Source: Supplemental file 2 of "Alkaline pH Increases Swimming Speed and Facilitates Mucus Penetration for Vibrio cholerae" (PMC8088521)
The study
The authors track single Vibrio cholerae cells of two strains (Classical O395 and El Tor C6706) in unprocessed mucus scraped from the small intestine of an adult pig, in liquid and in agarose gel. They compare conditions such as pH, and use coated beads to probe the physical properties of the mucus.

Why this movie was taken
It appears to be an example of the raw recordings used for tracking in mucus. The file has no descriptive caption or labels, so the medium (mucus rather than agarose), strain, genotype and pH are not certain; Classical O395 in mucus is the closest match in the text. Bacteria carry green fluorescent protein made from a constitutive promoter, shown here in grey; brightness marks cells and does not report their activity. Single panel, epifluorescence, 40× objective, sample about 130 µm deep at 37°C, so cells may be out of focus. The methods give 20 frames per second, so 121 frames would be about 6 s if none were skipped. No clock or scale bar.

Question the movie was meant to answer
How do individual bacteria behave in this material, and does that differ from cell to cell?

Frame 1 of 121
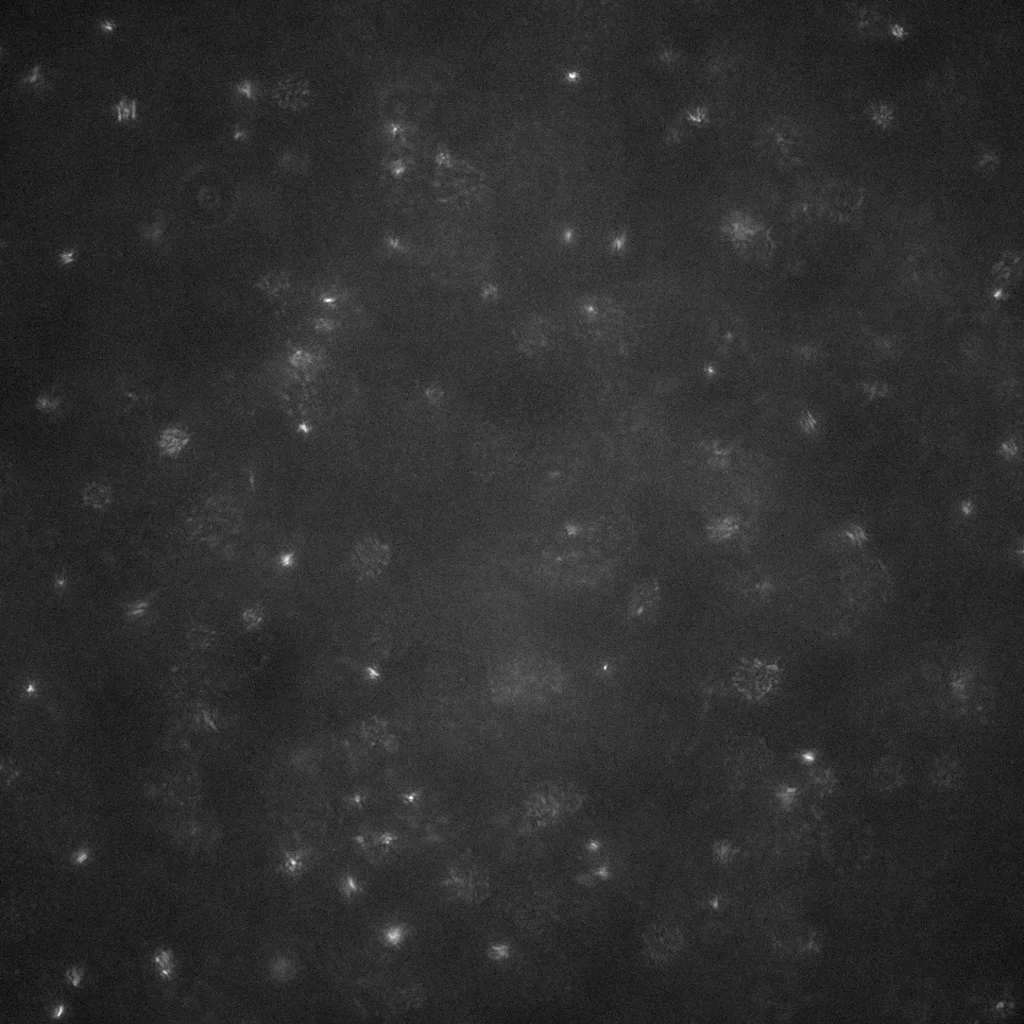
Vibrio cholerae cells are scattered, mostly as separate individuals, through the depth of what is probably pig intestinal mucus. Each is a curved rod with a single sheathed polar flagellum, turned by a motor that sodium ions drive. In liquid, other work shows fast swimming broken by reversals and flicks that reorient the cell. In the small intestine the bacterium has to cross mucus, a hydrated mesh of mucin glycoproteins, to reach the epithelium it colonises. The mesh can trap a cell, slow it, or leave pores and softer channels to swim through, so neighbours with the same flagellar machinery may behave differently. The recording will test that cell by cell.

Constitutive GFP marks dozens of bacteria here, some as compact points near the focal plane and many as broad, speckled patches. The patches are most likely single cells above or below focus, their light perhaps distorted by uneven material, so they should not be read as microcolonies or as dimmer, less active cells. The population therefore occupies many depths, with no obvious dense aggregate or swimming front. One frame cannot tell swimmers from trapped or non-motile cells; displacement over the next frames must separate directed swimming from confined jiggling and from shared drift of the gel.

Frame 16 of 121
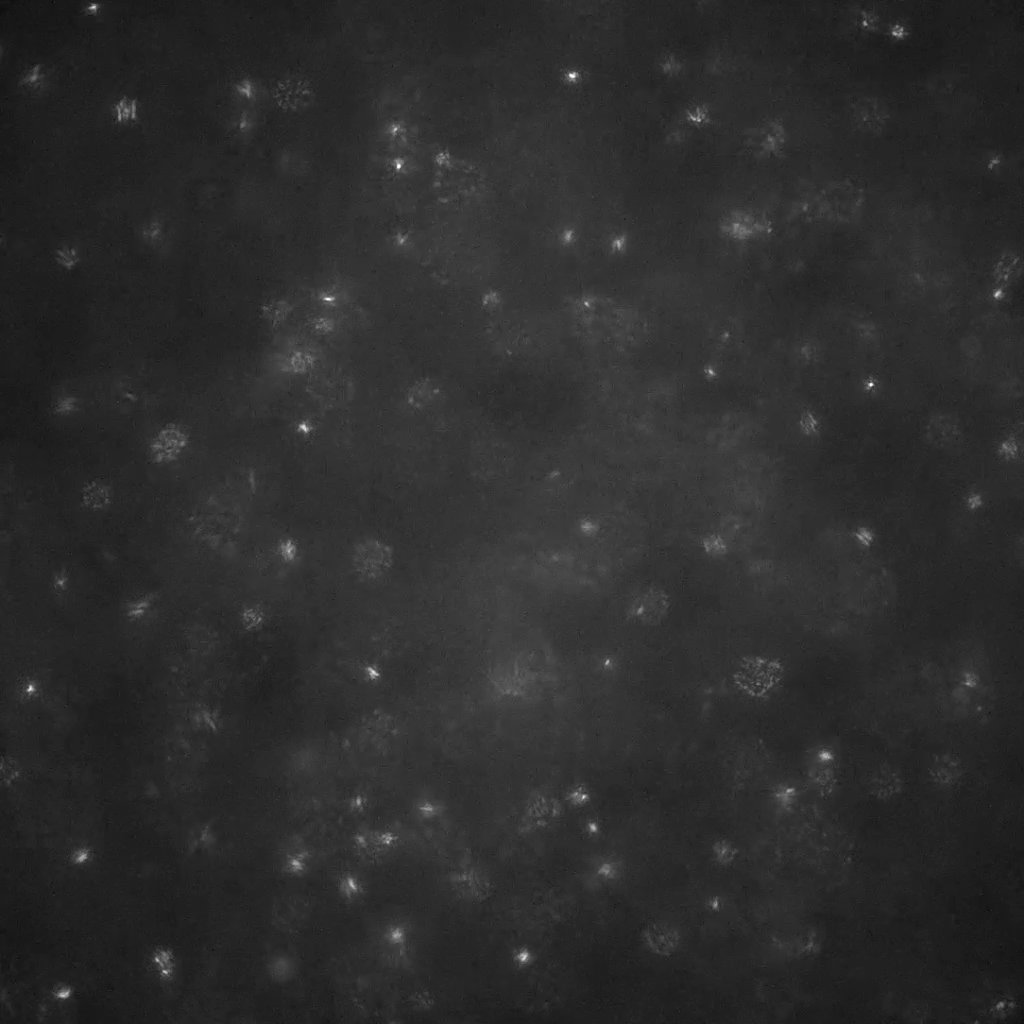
The bacteria are already sorting into held cells and movers. Over about 0.6 s, if recorded at 20 frames per second (every sixth frame only repeats the one before), most keep their positions, and many out-of-focus cells even keep the same speckle pattern, so they are barely moving or turning. They are probably confined by or stuck to the material, although stalled or absent flagellar rotation would look similar.

A minority travel in different directions, some along the lower edge and near the upper left corner, beside neighbours that stay fixed. This rules out shared drift as their cause and suggests flagellar propulsion, with steps too large and directional for simple jiggling. In the lower centre, one cell advances toward a blurred neighbour, pauses, then backs partway along its path. That fits a motor reversal, or a rebound from an obstacle. That neighbour sharpens into view, as does a cell in the right half of the field, so movement also occurs in depth. In the lower right, a cell that had kept its place slides about two focused widths at the end, the first sign that a held cell can get free.

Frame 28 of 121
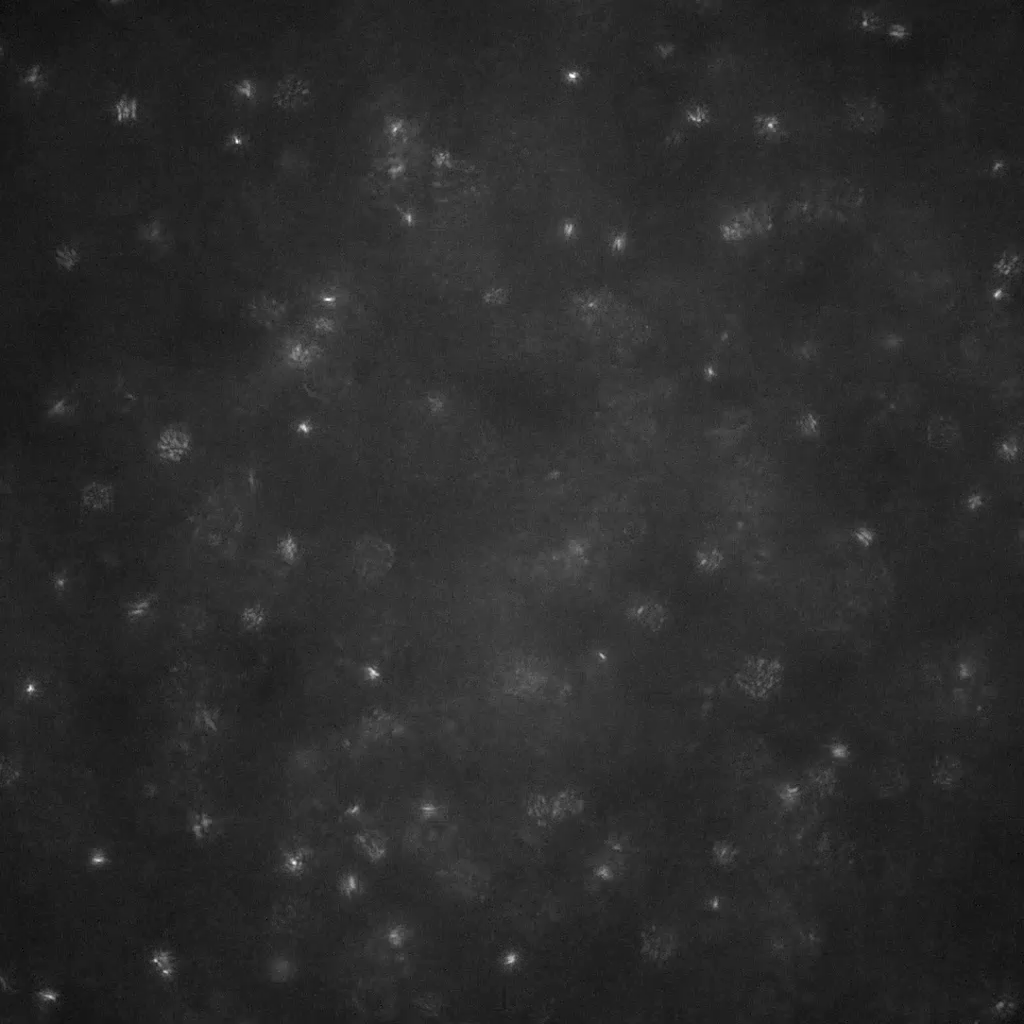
Movers advance in short, interrupted steps rather than long runs, and another held cell gets free. Left of upper centre, a cell that had hardly moved travels about three focused widths in under half a second, then stops. A mesh opening, release of a tether or a motor restarting could each allow this. Along the lower edge, two cells shift one way and one the opposite way while sharply focused neighbours stay put, so propulsion still explains this better than flow. One of them is backing along the line on which it recently advanced.

In the lower centre, the cell that had backed away keeps retreating to about where it began, slows beside a second, compact neighbour, then fades from focus. This trip out and back suggests a motor reversal within a pore, though rebound from mucin strands remains possible. The neighbour it first approached abruptly becomes a speckled patch, as expected if it left the focal plane; nearby cells stay sharp, so the focus itself did not change.

In the lower left, a small cell changes its tilt but hardly travels. It may be tethered or caged while its flagellum turns, although Brownian rotation could also do this. Immobility therefore need not mean an inactive motor.

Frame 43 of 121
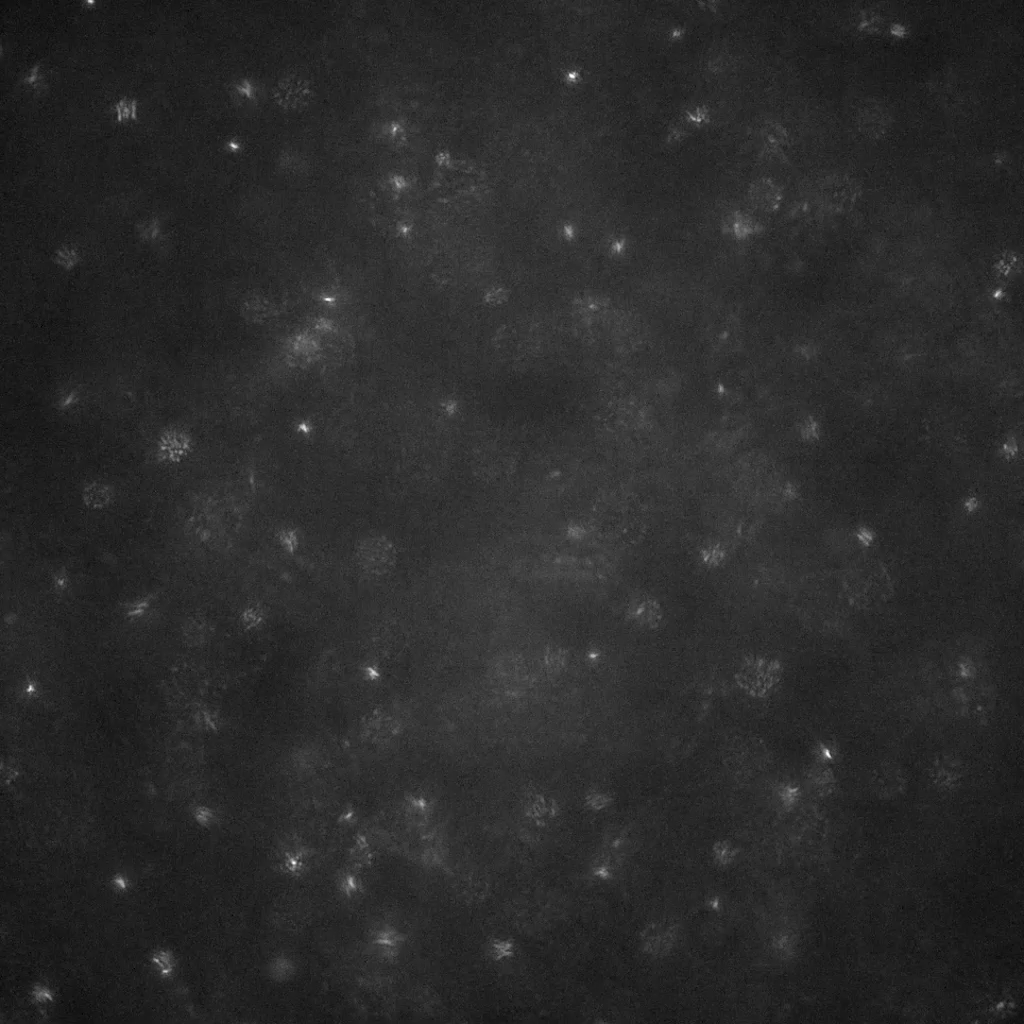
Pauses and turns punctuate the travel of a single Vibrio: near the lower left corner, a cell that had been sliding sideways and then stopped now sets off on a new course. It holds its position early in the interval, changes tilt, then travels diagonally about four focused widths in roughly 0.3 s at 20 recorded frames per second. The pause, turn and sustained displacement suggest a motor reversal or reorientation pointed the flagellum toward a passable opening. Release of a tether or resumed motor rotation could look the same.

Other cells take shorter steps in differing directions, so drift does not explain them. Near the upper right, a compact cell keeps its place, then abruptly becomes a dim patch while neighbours stay sharp, so it probably moved in depth.

Most bacteria remain held, some with nearly unchanged speckle patterns, consistent with tight confinement or adhesion. Local pore structure could account for this mixture, but differences in motor activity between cells are not excluded.

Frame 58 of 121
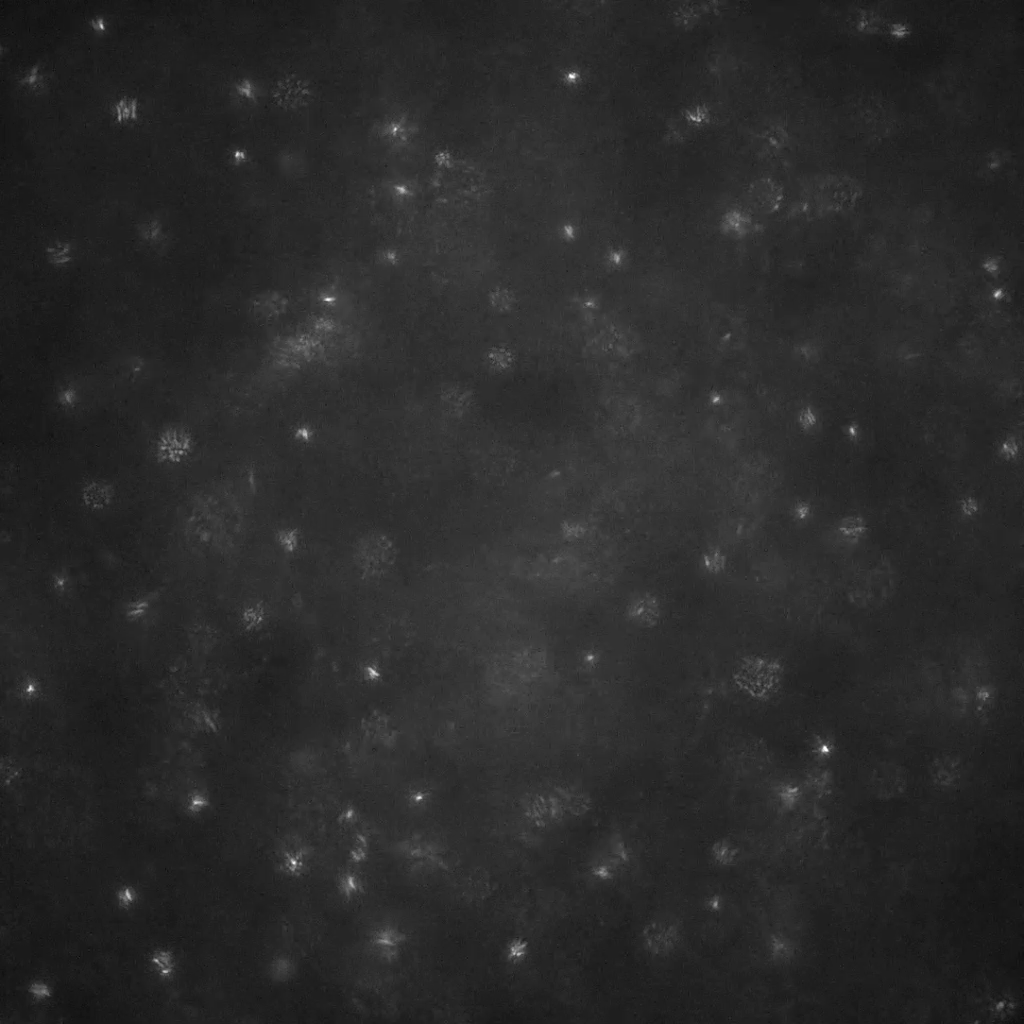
Several moving Vibrio cells are caught again soon after they start, so "held" and "moving" look like states a cell alternates between. A cell near the lower edge slides sideways early in the interval and then stops, and one entering at the upper left advances briefly and halts. A cell near the lower left corner waits, then shifts only at the end. Left of upper centre, the cell that had moved and stopped earlier now travels back the way it came, beyond its first position, as a motor reversal could make it do. These starts and stops are not synchronised, which argues against a common disturbance of the gel.

Some movement is in depth. At the right, two cells come sharply into view within about 0.1 s, at 20 recorded frames per second, then shift only about one focused width more, while a neighbour below them spreads into speckle. Opposite focus changes in nearby cells mean the bacteria moved, not the focus.

Swimmers probably cross pores and stall against mucin, although brief motor pauses could look alike. Many cells remain fixed, with unchanged speckle.

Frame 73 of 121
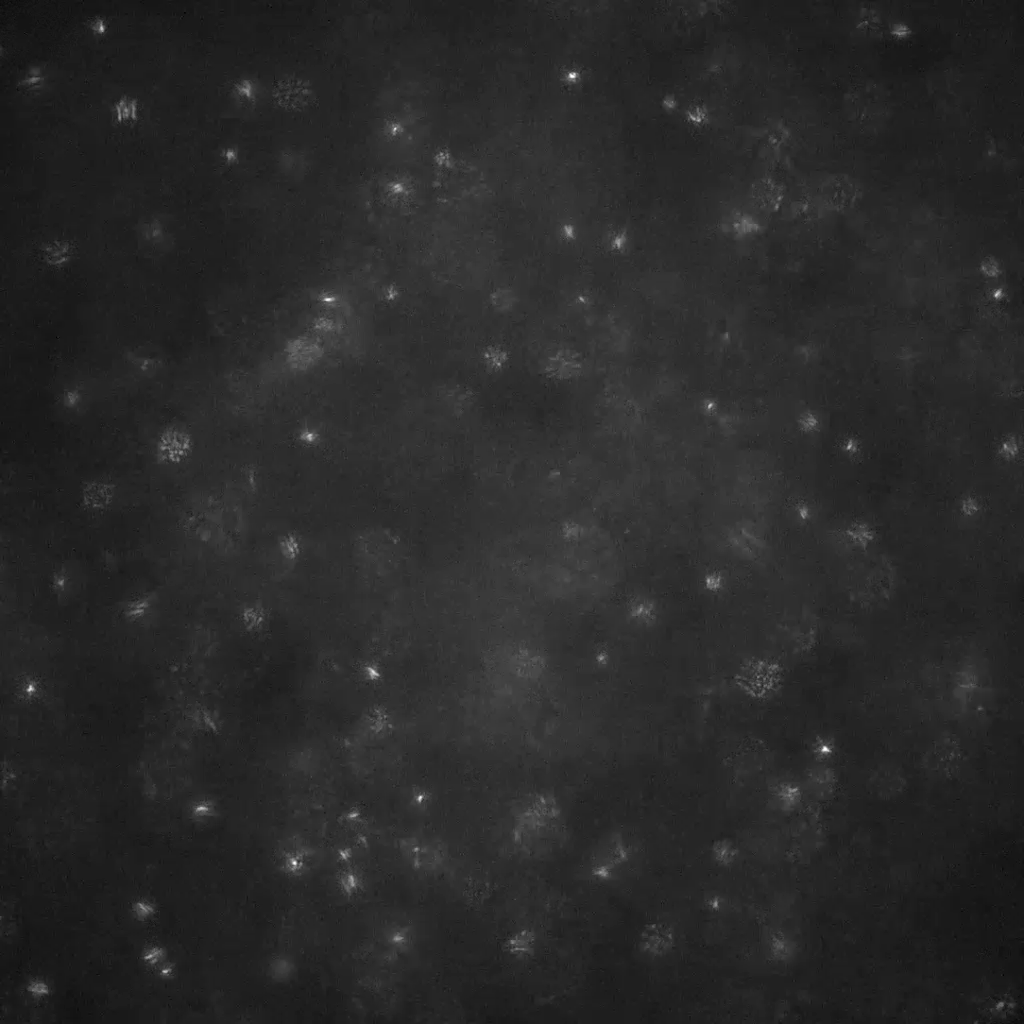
Individual Vibrio cells now show different ways of moving through the same material. The cell left of upper centre continues the return run begun in the last interval, advancing in nearly one direction and slowing toward the end. A sustained track of this kind would fit propulsion along a narrow, yielding channel. A cell right of centre instead jumps in the first 0.15 s, at 20 recorded frames per second, then stays put, as if it crossed a pore and stalled against mucin. Nearby cells shift in other directions or hold position, so drift cannot explain both tracks.

Near the centre, a speckled cell sharpens, then spreads again while hardly moving sideways. Its neighbour stays blurred, so the first cell probably moved in depth and back, by motor reversal or rebound within a cage. Late on, a cell emerges beside a held neighbour in the upper right and moves away, while the neighbour remains.

Many other cells keep both position and speckle, still consistent with tight trapping or adhesion, or with inactive motors.

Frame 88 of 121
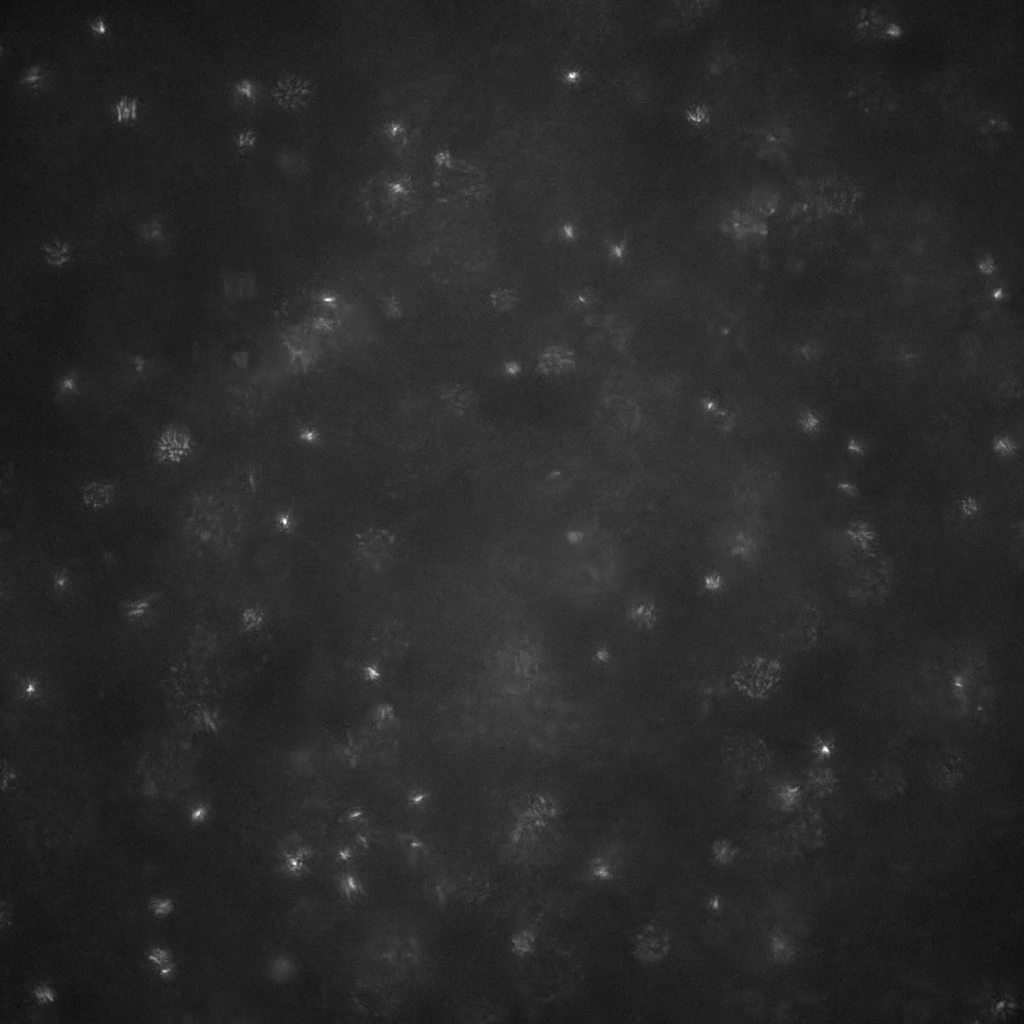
Most moving Vibrio cells still travel in brief, unsynchronised bouts, but one at the right breaks into a fast run. It first creeps one way, turns through at least a right angle, then covers about six focused widths in 0.25 s, at 20 recorded frames per second, while its neighbours stay put. In mucin solution as in buffer, this species makes flicks of about 90° before forward runs [PMC8478464], so this may be one, although deflection by mucin would look similar. Either way, a cell that had barely been moving plainly has working propulsion, so slow movement need not mean a weak motor.

Near the lower left corner, a cell waits about 0.25 s, slides sideways for a similar time and stops. Just above centre, another holds, makes one short jump and settles. Both fit crossing a pore and stalling again.

A cell in the left half instead creeps steadily one way while its speckle contracts to a point, so it also moves in depth. A neighbour keeps its place and speckle, so this is not shared gel flow. Slow propulsion through tight or yielding mesh is likely.

In the lower left, one held cell turns abruptly and another more gradually while barely travelling. Motor reversal against a tether could do this, as could Brownian rotation. Many others remain fixed.

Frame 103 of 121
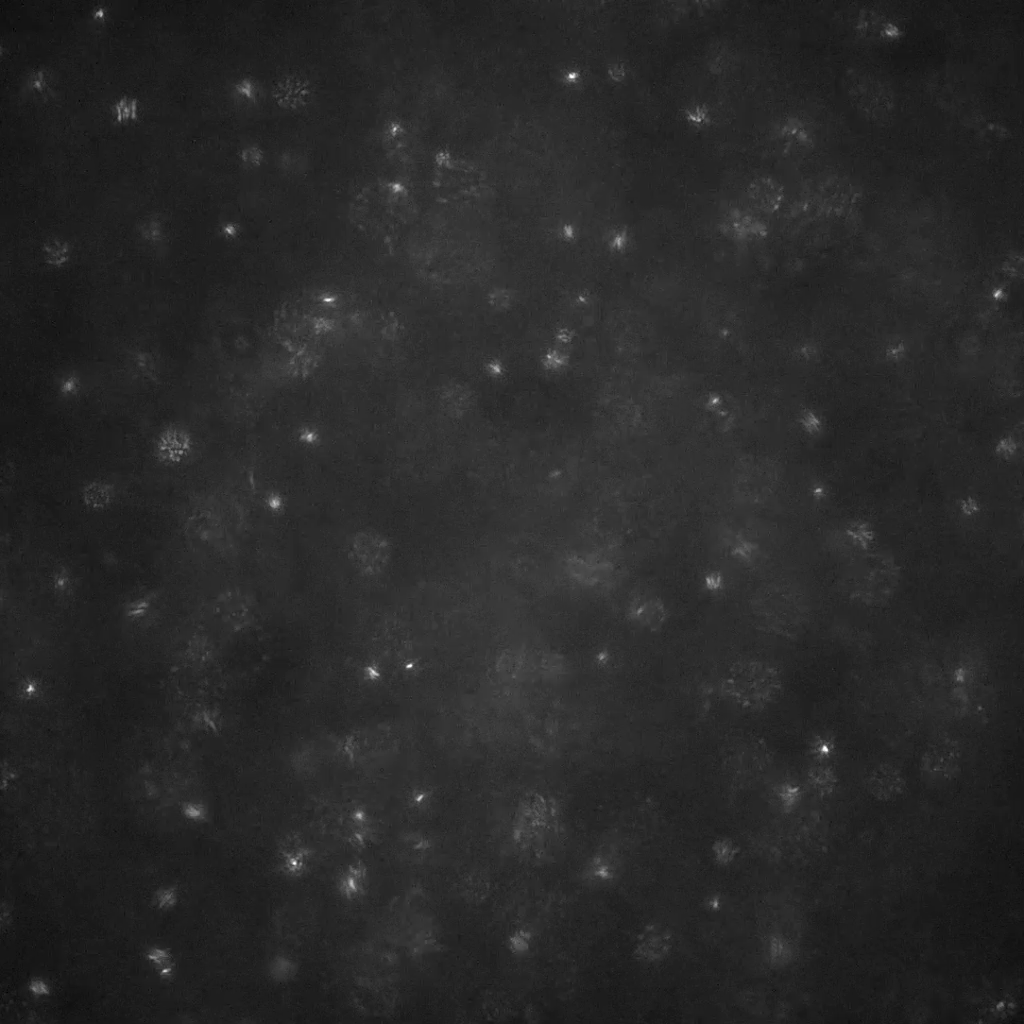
The fast cell at the right now reverses: it stops within about 0.15 s, then runs back along nearly the same line toward where it set out, while a speckled neighbour stays in place. Run-reverse-flick swimming persists in mucin solutions [PMC8478464], so a motor reversal is the likeliest cause, with elastic rebound the alternative.

The material can also hold one Vibrio while another passes within a few cell widths. In the lower centre, a cell that had stayed blurred comes into focus, curves past a stationary neighbour, slows and stops over about 0.5 s, at 20 recorded frames per second. The obstruction may differ over very short distances, or the neighbour is stuck or has a stalled motor; the swimmer also began at another depth. The gradual braking suggests tightening mesh, although loss of motor torque would look similar.

Left of centre, the cell that had been creeping moves forward slightly, backs up, then goes forward again beyond its starting area. Repeated motor reversals could let a cell probe its cage; rebound from elastic mucin could also produce the retreat. In the lower left, a held cell swings its tilt one way and back with little net travel, probably tethered or caged.

In the upper left, a blurred cell advances as it sharpens, then stays, while many neighbours keep both position and speckle.

